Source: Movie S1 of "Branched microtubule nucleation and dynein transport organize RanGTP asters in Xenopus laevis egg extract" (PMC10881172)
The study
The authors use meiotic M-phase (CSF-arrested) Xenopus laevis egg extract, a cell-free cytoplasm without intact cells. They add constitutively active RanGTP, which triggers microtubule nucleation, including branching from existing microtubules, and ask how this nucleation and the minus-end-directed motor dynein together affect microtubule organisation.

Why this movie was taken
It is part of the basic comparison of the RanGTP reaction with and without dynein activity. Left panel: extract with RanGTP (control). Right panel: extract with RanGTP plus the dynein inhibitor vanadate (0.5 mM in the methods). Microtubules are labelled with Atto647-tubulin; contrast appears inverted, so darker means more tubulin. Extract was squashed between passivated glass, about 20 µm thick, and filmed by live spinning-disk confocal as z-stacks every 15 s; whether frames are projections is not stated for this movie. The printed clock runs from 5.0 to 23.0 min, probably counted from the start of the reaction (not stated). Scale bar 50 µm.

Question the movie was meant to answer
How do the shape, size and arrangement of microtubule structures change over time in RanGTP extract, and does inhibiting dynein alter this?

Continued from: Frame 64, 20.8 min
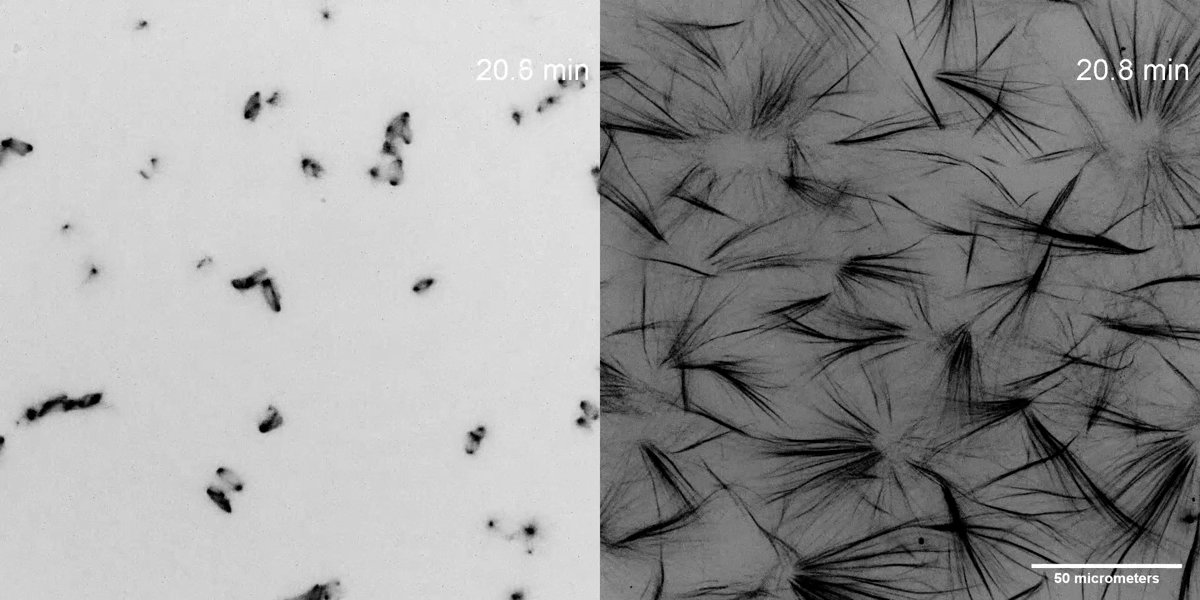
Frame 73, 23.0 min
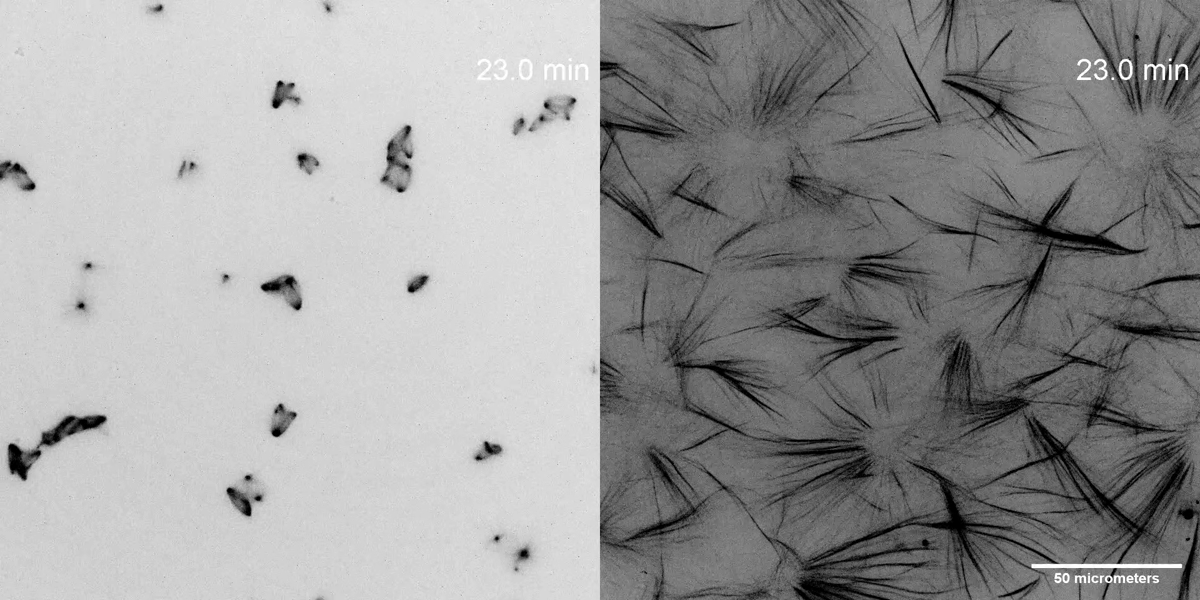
In control extract, bodies that met pole to pole are now fusing into shared-pole, multipolar assemblies. The chevron folds further, its outer tips closing from about 15 to 12 µm, while the lens-shaped and triangular bodies join at a common pole. The left-hand chain shortens by a few micrometres, to about 20 µm, as a body entering from the edge stays linked by a thin bridge. Two isolated asters approach from about 18 to 13 µm, mostly before 22 min, then nearly stall. Pole focusing by dynein probably drives this, and a hazy tuft condensing to a point shows focusing continues. Pale middles persist, so something still resists full collapse; in the lower-left barrel the middle empties until its two poles look like separate foci.

Without dynein activity, fan apices become paler and many rays fade, the densely labelled area ending at a little under half its peak near 12 min. The cytoplasm between arrays does not fade with them, so microtubule loss is more likely than bleaching. Crossings keep their angles. The two reactions therefore end as compact, separated spindle-like bodies versus a thinning, interpenetrating field of unfocused fans, supporting dynein as the organiser, within vanadate's limited specificity.

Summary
RanGTP drives M-phase cytoplasm to nucleate microtubules without centrosomes or chromosomes, and dynein activity appears to decide what that polymer becomes. In control extract, tufts at 5 min sharpened into small asters by about 9 min, probably as dynein gathered minus ends while branching and plus-end growth supplied the halos. From 9-10 min close neighbours approached one another, on average at about 0.5-1 µm/min and in the clearest cases at 2-3 µm/min, often along visible bridges, while widely spaced asters did not approach consistently. By 16-18.5 min clusters had become compact, spindle-like bodies with dense poles and paler middles, and by 23 min several had joined pole to pole into multipolar assemblies.

With vanadate, needles at 5 min grew into splayed fans, presumably plus-end-out, that filled the field by 9-12 min. They crossed and touched but kept their angles and did not visibly contract. Growth stopped at about 11-12 min. From 12-14 min the apices of the largest arrays paled and opened, leaving outward rays around weakly labelled centres, and by 23 min the densely labelled area had fallen to a little under half its peak.

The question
Control structures progress from small asters to clusters to separate spindle-like bodies, about 10 µm long when single and longer when joined (5, 9, 12, 18.5 and 23 min). Vanadate-treated structures progress from needles to fans, the largest tens of micrometres long, in an interpenetrating field (9-23 min) that thins after 12 min. The movie therefore clearly shows that vanadate changes shape, size and arrangement: nucleation and growth continue, but focusing and clustering fail. Alone, it only partly answers whether dynein is responsible, because vanadate can affect other ATPases and this is one field per condition. A companion movie strengthens the case: fans released from dynein inhibition refocus into asters within about 2-4 min. Polarity is unlabelled here, but in companion movies the minus-end marker NEDD1 is concentrated toward the tapered tip of fans. The panels' differing contrast prevents comparison of total polymer.

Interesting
1. Large vanadate fans open at their apices from 12-14 min, and some end with rays on several sides of a pale centre. In the upper-right fan the ray bases withdraw about 20 µm from 14 to 23 min while the outer margin recedes instead of advancing. Net loss near the minus ends explains this better than outward sliding by kinesin-5. In a companion speckle movie, tubulin and NEDD1 move toward an aster's centre at about 1 µm/min but stay almost still in a fan, though possibly at another stage. The opening is clear; the cause is less certain. Follow speckles through the opening with EB1 and a minus-end marker, and inhibit depolymerases and kinesin-5 separately.

2. Control asters lose their wide halos as spindle-like bodies form (from about 11 to 18.5 min). Microtubules may be shortening or being drawn into the bodies, and the two changes may be linked. The cores and background do not fade with the halos, so bleaching is unlikely to be the main cause. Track EB1 comets and compare with fixed time points.

3. Control bodies join at poles yet keep pale middles and separate outer poles, with clusters sometimes becoming multipolar. Pole number may depend on how many asters join, while an outward force resists collapse. Joining is clear; the rule is a guess. Vary RanGTP dose to change aster density, count poles, and inhibit kinesin-5.

